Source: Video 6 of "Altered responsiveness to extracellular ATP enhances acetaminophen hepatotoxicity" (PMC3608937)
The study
The authors use mice, the human liver line HepG2 and primary mouse hepatocytes to test whether ATP outside cells plays a part in liver cell damage after APAP overdose, and examine calcium signals inside cells.

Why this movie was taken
It is the control recording for the primary mouse hepatocyte calcium experiments; companion movies show APAP-treated cells. Cells on glass coverslips in Hepes-buffered solution were loaded with the calcium dye Fluo-4-AM (4 µM) and filmed by time-lapse confocal microscopy; ATP (10 µM) was added as the trigger. Single panel. The dye's fluorescence, brighter when calcium rises, is shown in a false-colour "rainbow" palette; no colour key is given. Unsure: the caption is titled "control" but its text also mentions APAP (20 mM, 6 h), perhaps copied from the other captions. The moment of ATP addition, frame interval and scale are not given for this movie, and no clock or scale bar is visible in the frames supplied.

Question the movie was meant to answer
Does the calcium signal in these hepatocytes change when ATP is added, and if so, how and for how long?

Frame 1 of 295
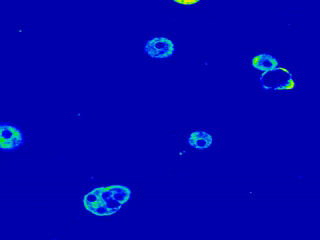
These are primary mouse hepatocytes, sparse and rounded on glass, mostly without neighbours, so calcium waves have few routes from cell to cell through gap junctions. Hepatocytes normally keep cytosolic calcium near 100 nM by pumping it into the ER and out across the plasma membrane. In other hepatocyte work, extracellular ATP activates Gq-coupled P2Y receptors, and phospholipase C then makes IP3, which opens ER calcium channels. Store-operated entry can prolong the rise, and P2X channels can admit calcium directly. The experiment asks whether 10 µM ATP sets off this response in control cells.

Most cells appear to be at a low, probably resting level, with modest, patchy Fluo-4 signal in the cytoplasm, although one frame cannot show whether ATP is already present. Several cells have one round, dim area, probably the nucleus. Fluo-4 often enters nuclei, so this contrast and the graininess suggest some dye is held in organelles. The largest profile, one cell or two pressed together, holds several dim compartments, perhaps nuclei plus vacuoles or lipid droplets. One cell of the touching pair has signal only in a thin rim and end cap around a dim interior, suggesting a large vacuole or injury. The brightest cell, cut by the field edge, may have higher calcium or simply more dye.

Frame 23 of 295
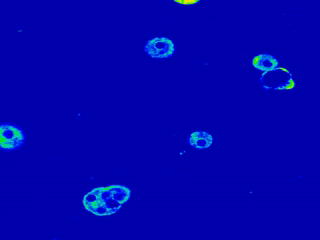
The hepatocytes show no calcium event over this interval: no cell spikes, oscillates or passes a wave. At rest, small leaks from the ER and across the plasma membrane are probably balanced by SERCA and plasma-membrane calcium pumps. This fits a baseline before ATP acts, but a cell that does not respond would look the same, and the moment of addition is unknown.

The baseline is not quite flat, though. Fluo-4 signal slips by roughly 3–6% in the upper and small isolated cells, the intact cell of the touching pair and the large profile. A smooth loss shared by separate cells is more likely dye bleaching or slow dye loss than calcium falling in all of them together. The bright cell at the field edge fades less.

The largely empty cell loses signal about twice as fast, around a tenth in its end cap. It may be leaking dye or be poorer at retaining it, although stronger bleaching of that dye would look the same. The bright caps do not flash or spread, so they are unlikely to be brief calcium transients; denser or compartmentalised dye is more likely.

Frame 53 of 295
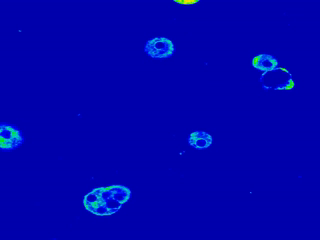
The hepatocytes still show no calcium event: no cell brightens, flashes or oscillates, so there is no sign of IP3-driven release from the ER. The slow fade continues, with Fluo-4 signal down by a further 7–9% in the isolated cells, the intact cell of the pair and the large profile. Because these separate cells fade together and smoothly, bleaching or slow dye loss is the simplest cause, and later falls in signal will have to be judged against this drift. A rapid rise should still be easy to recognise. Whether ATP has reached the cells is unknown.

The one local difference is in the cell cut by the left edge: its dim nuclear area and surrounding cytoplasm shift slightly outward, and its visible signal drops more than its neighbours' do. This is better read as a weakly attached, rounded cell moving or tilting through the optical section than as a calcium change. The largely empty cell keeps the shape of its rim and cap, but both continue to dim a little faster than the other cells.

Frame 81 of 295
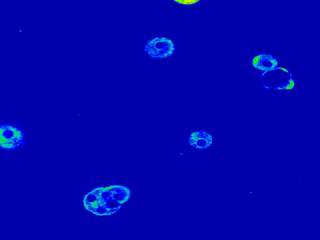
The hepatocytes still show no calcium event. No cell rises, waves or oscillates in Fluo-4 signal, so there is still no sign of IP3-driven ER release. In other hepatocyte work, ATP usually evokes sharp calcium spikes that spread as waves through the cell (PMC3479951), and nothing of that kind appears here. The simplest reading is that ATP has not yet acted, though unresponsive cells remain possible. The fully visible cells lose another 8–10% of their signal at the same smooth pace, which again looks like bleaching or dye loss shared by all of them rather than a physiological fall.

The cell at the left edge moves the other way this time: its dim, probable nucleus shifts further into view, and its signal recovers slightly while its neighbours fade. That supports a loosely attached cell sliding through the optical section rather than a calcium transient. The large cell or pair keeps its dim compartments, and the largely empty cell keeps its outline while still fading, so neither shows progressive swelling or rupture.

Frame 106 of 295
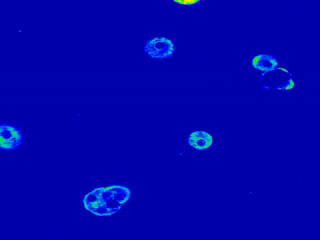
The small isolated hepatocyte has begun a calcium rise, the first in this movie. Its Fluo-4 signal follows the slow fade of the other cells until late in the interval, then lifts faintly on one side, and in the next distinct image jumps across the whole cytoplasm, still strongest on that side. The dim nuclear area lifts too, but lags well behind, as expected if calcium diffuses in through nuclear pores. The cell keeps its place and nearly the same outline while the others do not brighten, so a focus change or dye leakage is less likely. A rise this abrupt that starts locally and engulfs the cell fits IP3-driven, self-amplifying release from the ER, probably through P2Y receptors if ATP has just arrived; spontaneous release or calcium entry through P2X channels remains possible.

The other cells keep fading at their earlier pace, so any response is not synchronous; receptor number, IP3 sensitivity or ATP arrival may differ between cells. The left-edge cell slides slightly back out of view just before the rise. Disturbance by added fluid could do this, but the cell made similar excursions earlier, so it does not mark ATP addition.

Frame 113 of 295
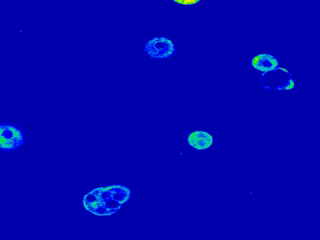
A second hepatocyte has joined the calcium response while the first holds its rise. In the small isolated cell, Fluo-4 climbs quickly through the cytoplasm and the probable nucleus fills in soon after, as expected if calcium diffuses through nuclear pores. The signal then levels off, with perhaps a slight dip in the nucleus, so release and any entry now roughly balance SERCA and plasma-membrane pumping.

The intact cell of the touching pair stays flat until the end of the interval, then brightens around its whole cytoplasm while its nucleus remains dim, much like the first cell's early stage. Its cap brightens too, so at least part of that dye probably senses cytosolic calcium. Two separated cells responding in succession makes ATP arrival more likely than one spontaneous event; the delay may reflect differing receptor number or IP3 sensitivity. The largely empty partner does not respond, consistent with injury or poor coupling, and the other cells show no clear rise.

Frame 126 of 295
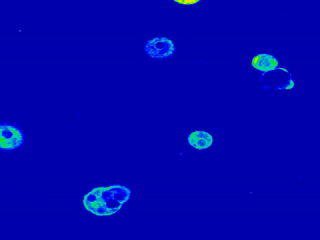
The calcium response is spreading through the population one cell at a time, with each hepatocyte keeping its own delay. In the intact cell of the touching pair, Fluo-4 signal fills the nucleus just after the cytoplasm and briefly exceeds it, then starts to ease, while the cytoplasm stays high. In the small isolated cell the nucleus has already dropped by about a quarter while the cytoplasm falls only slightly. Calcium probably enters and leaves through nuclear pores, as vasopressin-evoked waves spread into hepatocyte nuclei in other work (PMC3599436). The nuclear dip may be the better sign that free calcium has passed its peak, since some cytoplasmic dye may sit in organelles.

Late in the interval the large profile begins to brighten, but only in its larger lobe; the smaller lobe does not rise. This favours two cells pressed together, with no visible spread across the contact. Two round compartments in the responding lobe lighten just after its cytoplasm, so they are probably two nuclei, as in many mouse hepatocytes, while the darkest compartments stay dark, more like vacuoles or lipid droplets. The left-edge cell also brightens in its cytoplasm. The upper isolated cell and the largely empty one remain unresponsive.

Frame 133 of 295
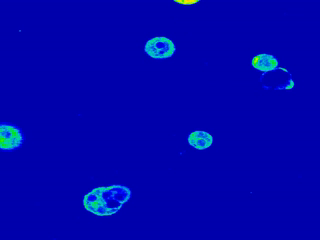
The upper isolated hepatocyte, silent until now, joins the calcium response, so its earlier lack of signal was a longer delay rather than a failure to respond. Its Fluo-4 signal lifts faintly at first, more on one side, then climbs steeply through the whole cytoplasm, while its round dim compartment has barely begun to lighten. Such a delayed but abrupt onset fits IP3 building to a threshold, after which calcium-induced opening of IP3 receptors makes ER release self-amplifying; later ATP arrival could also contribute.

In the left-edge cell, the cytoplasm brightens a little further and the dim nucleus fills in strongly while the cell edge hardly moves, so this is a real calcium rise reaching the nucleus, slower than in the other cells. The large profile peaks in its larger lobe and starts to fall, and its two probable nuclei brighten to a peak and begin to dim as well; the smaller lobe still does not respond. The small isolated cell and the intact pair cell keep raised cytoplasm, suggesting continued release or entry roughly matched by pumping, although the pair cell's nucleus is already easing. The largely empty cell still does not respond.

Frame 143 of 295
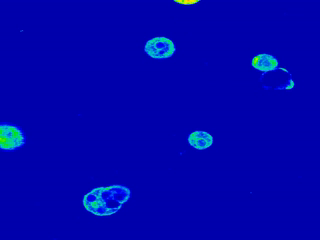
The hepatocytes have moved from recruitment to the first stage of recovery: no fully visible cell starts a rise, none oscillates, and each now keeps its own time course. The small isolated cell and the intact cell of the pair hold nearly steady in the cytoplasm. The larger lobe of the large profile loses over a tenth of its Fluo-4 signal, more than its fading neighbour lobe, and its two probable nuclei dim further, so pumping already exceeds release there. ER release alone usually fades as stores empty, so the cells that stay high suggest continued entry, probably store-operated or through P2X channels. Fluo-4 alone cannot separate these sources.

The upper isolated cell peaks early in the interval and begins to ease. Its round dim compartment lightens just after the cytoplasm, to about a third of the cytoplasmic brightness, then darkens again. That delayed, transient filling suits a nucleus better than a vacuole or lipid droplet, although it fills less than the other nuclei.

In the left-edge cell, the dim nuclear area almost merges with the cytoplasm while the cell edge slides further into view, so calcium entering the nucleus and tilting through the optical section probably both contribute. The cell cut by the upper edge also looks slightly brighter, perhaps a small response. The largely empty cell remains unresponsive.

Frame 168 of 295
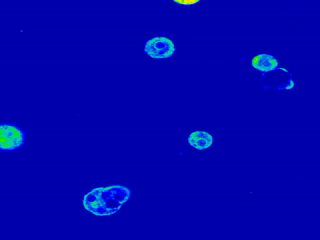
The hepatocytes keep raised cytoplasmic calcium, while their nuclei show recovery most clearly. Fluo-4 signal falls by 7–10% in the cytoplasm of the small, upper and intact pair cells, little more than the fade seen in every cell before the response, so this decline by itself says little about calcium. The nuclei of the small cell and the pair cell dim by about a quarter over the same time. Bleaching would need to be much faster in the nucleus to explain that, so free calcium is probably falling as SERCA and plasma-membrane pumps outpace release and entry, perhaps because P2Y receptors desensitise or ectonucleotidases break down the ATP.

The larger lobe of the large profile drops slightly faster than its unresponsive neighbour lobe, a small real recovery. All these falls are far slower than the abrupt onsets, which fits self-amplifying ER release followed by continued entry that delays recovery. The left-edge cell stays high, nucleus included, while moving slightly. The upper-edge cell brightens a little more and then levels off. No cell oscillates, and the largely empty cell shows no response and keeps fading.

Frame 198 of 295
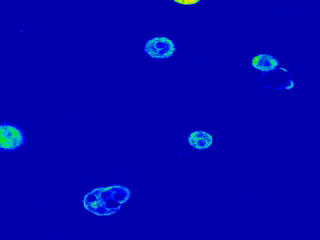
The hepatocytes diverge in how fast they recover, with no second rise or oscillation. The clearest fall is in the responding lobe of the large profile: its Fluo-4 signal drops by about a quarter while the unresponsive lobe beside it loses a tenth, and its two probable nuclei are almost as dark as before the response. Calcium there is probably nearing rest. In the intact cell of the touching pair the nucleus loses over 40% of its signal and the cytoplasm much less, so its free calcium is falling too. The upper isolated cell dims a little faster than the shared fade, and the small isolated cell only at the pace of that fade, so its cytoplasmic calcium has not clearly fallen.

Removal by SERCA and plasma-membrane pumps therefore outpaces release and entry by different margins in different cells. In other hepatocyte work, ATP usually evokes repeated calcium spikes (PMC3479951); a single slow decline instead suggests lasting stimulation and entry, or impaired pumping in freshly isolated cells.

The left-edge cell stays in place, so its slight dimming, stronger in the nucleus, may be a real fall in calcium. The compartments that never filled remain dark, like vacuoles or lipid droplets, and no cell visibly swells or blebs. The largely empty cell remains unresponsive.

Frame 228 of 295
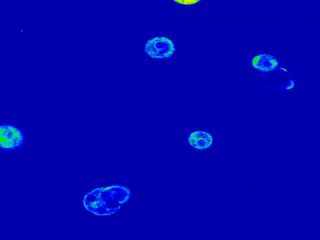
The hepatocytes are still recovering, each at its own pace. In the left-edge cell, which barely moves, Fluo-4 signal dims gradually and the nucleus, which had almost merged with the cytoplasm, loses about a quarter of its signal and stands out again. With little movement to explain it, this supports a real calcium fall in nucleus and cytoplasm together, since calcium can leave through nuclear pores as SERCA and plasma-membrane pumps lower the cytosolic level.

The intact cell of the touching pair and the large profile fall at least as much. The pair cell's nucleus loses half its remaining signal, and the responding lobe of the large profile is back to about the brightness, relative to its unresponsive neighbour, that it had before the response, so its calcium has probably returned close to rest. The two isolated cells dim about as fast as the shared fade alone would predict. The bright cell at the upper edge fades only slightly, but it responds and bleaches differently from the others, so it does not rule bleaching out. No cell spikes again, so any remaining ATP probably sustains a weak, steady signal in some cells rather than repeated ER release.

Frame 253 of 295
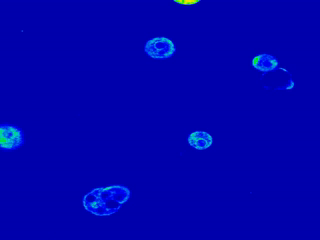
The hepatocytes continue their slow recovery, with no new rise, spike or abrupt return to rest. The intact cell of the touching pair now dims most, losing about a fifth of its Fluo-4 signal, roughly twice what the shared fade would remove, so its calcium is still falling. The upper isolated cell also loses more than fading predicts, the first clear sign that its long rise is giving way. The small isolated cell fades little faster than before the response, but its nucleus dims by about a quarter, so some of its free calcium is probably being cleared.

In the left-edge cell the signal eases and the nucleus stands out more clearly, consistent with calcium being lost from it as pumps lower the cytosolic level. The cell also slides slightly out of view, so movement contributes. The large profile dims about equally in both lobes, as expected of dye loss once the calcium response is over.

This uneven recovery suggests that each cell sets its own balance between calcium entry and removal, as each had its own delay at onset. Outlines stay intact, with no blebbing or sudden dye loss, so the prolonged rise has not visibly damaged these cells.

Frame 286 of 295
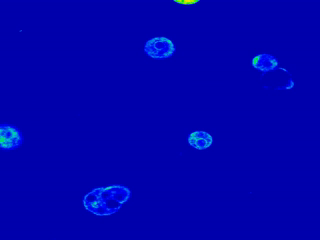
The hepatocytes end this interval with calcium still falling slowly in some cells and no renewed release: no cell spikes, oscillates or drops abruptly in Fluo-4 signal. The intact cell of the touching pair loses nearly a quarter of its signal, more than fading explains, and its nucleus is again almost as dark as before the response, so its calcium is probably near rest. The upper isolated cell falls somewhat faster than the shared fade. The small isolated cell and the large profile lose only about a tenth, which fading alone could cause.

The left-edge cell holds its cytoplasmic signal at first, then dims as it slides out of view. This late dimming is weak evidence of calcium loss, although the nucleus keeps darkening relative to the cytoplasm.

Near the end of the movie, the answer to the question is a staggered, single rise with recovery that differs between cells: essentially complete in the responding lobe of the large profile, well advanced in the pair cell, and slow in the two isolated cells. ATP is the likely trigger, but without the addition time or frame interval, neither latency nor duration can be given in seconds. Outlines stay intact, and the largely empty cell never clearly responds.

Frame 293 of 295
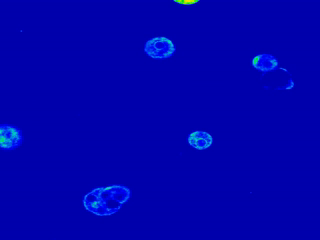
The hepatocytes end the movie without a new calcium event: Fluo-4 signal in the touching pair's intact cell, both isolated cells and the large profile stays essentially the same over these few frames. What remains differs between cells. The small isolated cell still has a nucleus brighter than before its response and a cytoplasm above its pre-response level despite the fading, so release and any continued entry probably still nearly match SERCA and plasma-membrane pumping there. The upper cell is close to its pre-response brightness, which after so much fading may also mean calcium slightly above rest. The pair cell and the large profile have fallen below theirs and are probably at or near rest.

The left-edge cell shows only a slight rearrangement of its cytoplasmic patches around the nucleus and a small loss of signal, which fits movement through the optical section better than renewed signalling. The largely empty cell keeps its outline, but its rim and cap are now faint, and no cell ruptures or blebs.

The movie ends before every cell recovers, so the full duration of the longest responses remains unknown.

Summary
These mouse hepatocytes hold calcium low by balancing small leaks against SERCA and plasma-membrane pumps. In other hepatocyte work, ATP causes IP3-driven release from the ER, usually as repeated spikes (PMC3479951), and calcium entry can prolong the rise. Before any response, the fully visible cells lose about a quarter of their Fluo-4 signal over 100 frames at a similar, smooth pace, best explained by bleaching or dye loss. The small isolated cell then rises at frames 103–108, the touching pair's intact cell at 111–118, the larger lobe of the large profile and the left-edge cell from about 121, and the upper isolated cell at 128–136. In each, nuclear or probable nuclear signal follows the cytoplasm. No cell oscillates.

Recovery differs between cells. Relative to its unresponsive neighbour lobe, the large profile's responding lobe is back to its earlier level by about frame 228. The pair cell nears rest by the end. The upper cell recovers slowly, and the small cell's cytoplasm falls only as fast as the earlier fade.

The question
Partly answered. Calcium does rise: compare frame 101, before any response, with frame 136, when both isolated cells, the intact pair cell, the left-edge cell and the larger lobe are raised. Onsets are staggered, steep in most cells and gradual in the left-edge cell. Each response is a single rise, followed by slow decline that is part calcium recovery and part dye fading (frames 143, 228 and 293).

ATP is the likely trigger, but its addition is not marked, so causation and latency are not shown. Duration is known only in frames, and because dye is fading, the level of calcium left in the isolated cells at the end depends on assuming a constant fade. The caption's APAP wording also leaves the control status unsure.

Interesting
1. Separated cells respond one after another, over about 27 frames, or roughly 11 distinct images. In intact liver, graded receptor density sets the order in which hepatocytes respond (PMC3479951); here uneven ATP arrival is equally possible. The stagger is clear; its cause is not. Fast uniform perfusion with a tracer dye, repeated ATP pulses and P2Y blockers would test it: a cell-intrinsic delay should keep its order.

2. Nuclei fill just after the cytoplasm and then dim faster. In the small and pair cells the nucleus briefly matches or exceeds the cytoplasm; two compartments in the large profile and one in the upper cell fill only partly and transiently, while other compartments never do. The filling ones are probably nuclei and the rest vacuoles or lipid droplets. I am confident of the order and fairly sure of the identities. Some cytoplasmic dye may sit in organelles, so the nucleus may follow free calcium better. A nuclear stain, a lipid dye and targeted calcium sensors would test both.

3. The response stops at cell contacts. The smaller lobe of the large profile does not rise beside its responding neighbour, and the largely empty cell does not rise beside the pair cell. Missing gap-junction coupling or damaged neighbours could explain this. The empty cell also fades faster than the others, perhaps by leaking dye. The lack of response is clear; injury is a guess. Propidium iodide, a calcium-insensitive dye and gap-junction dye transfer would separate these.

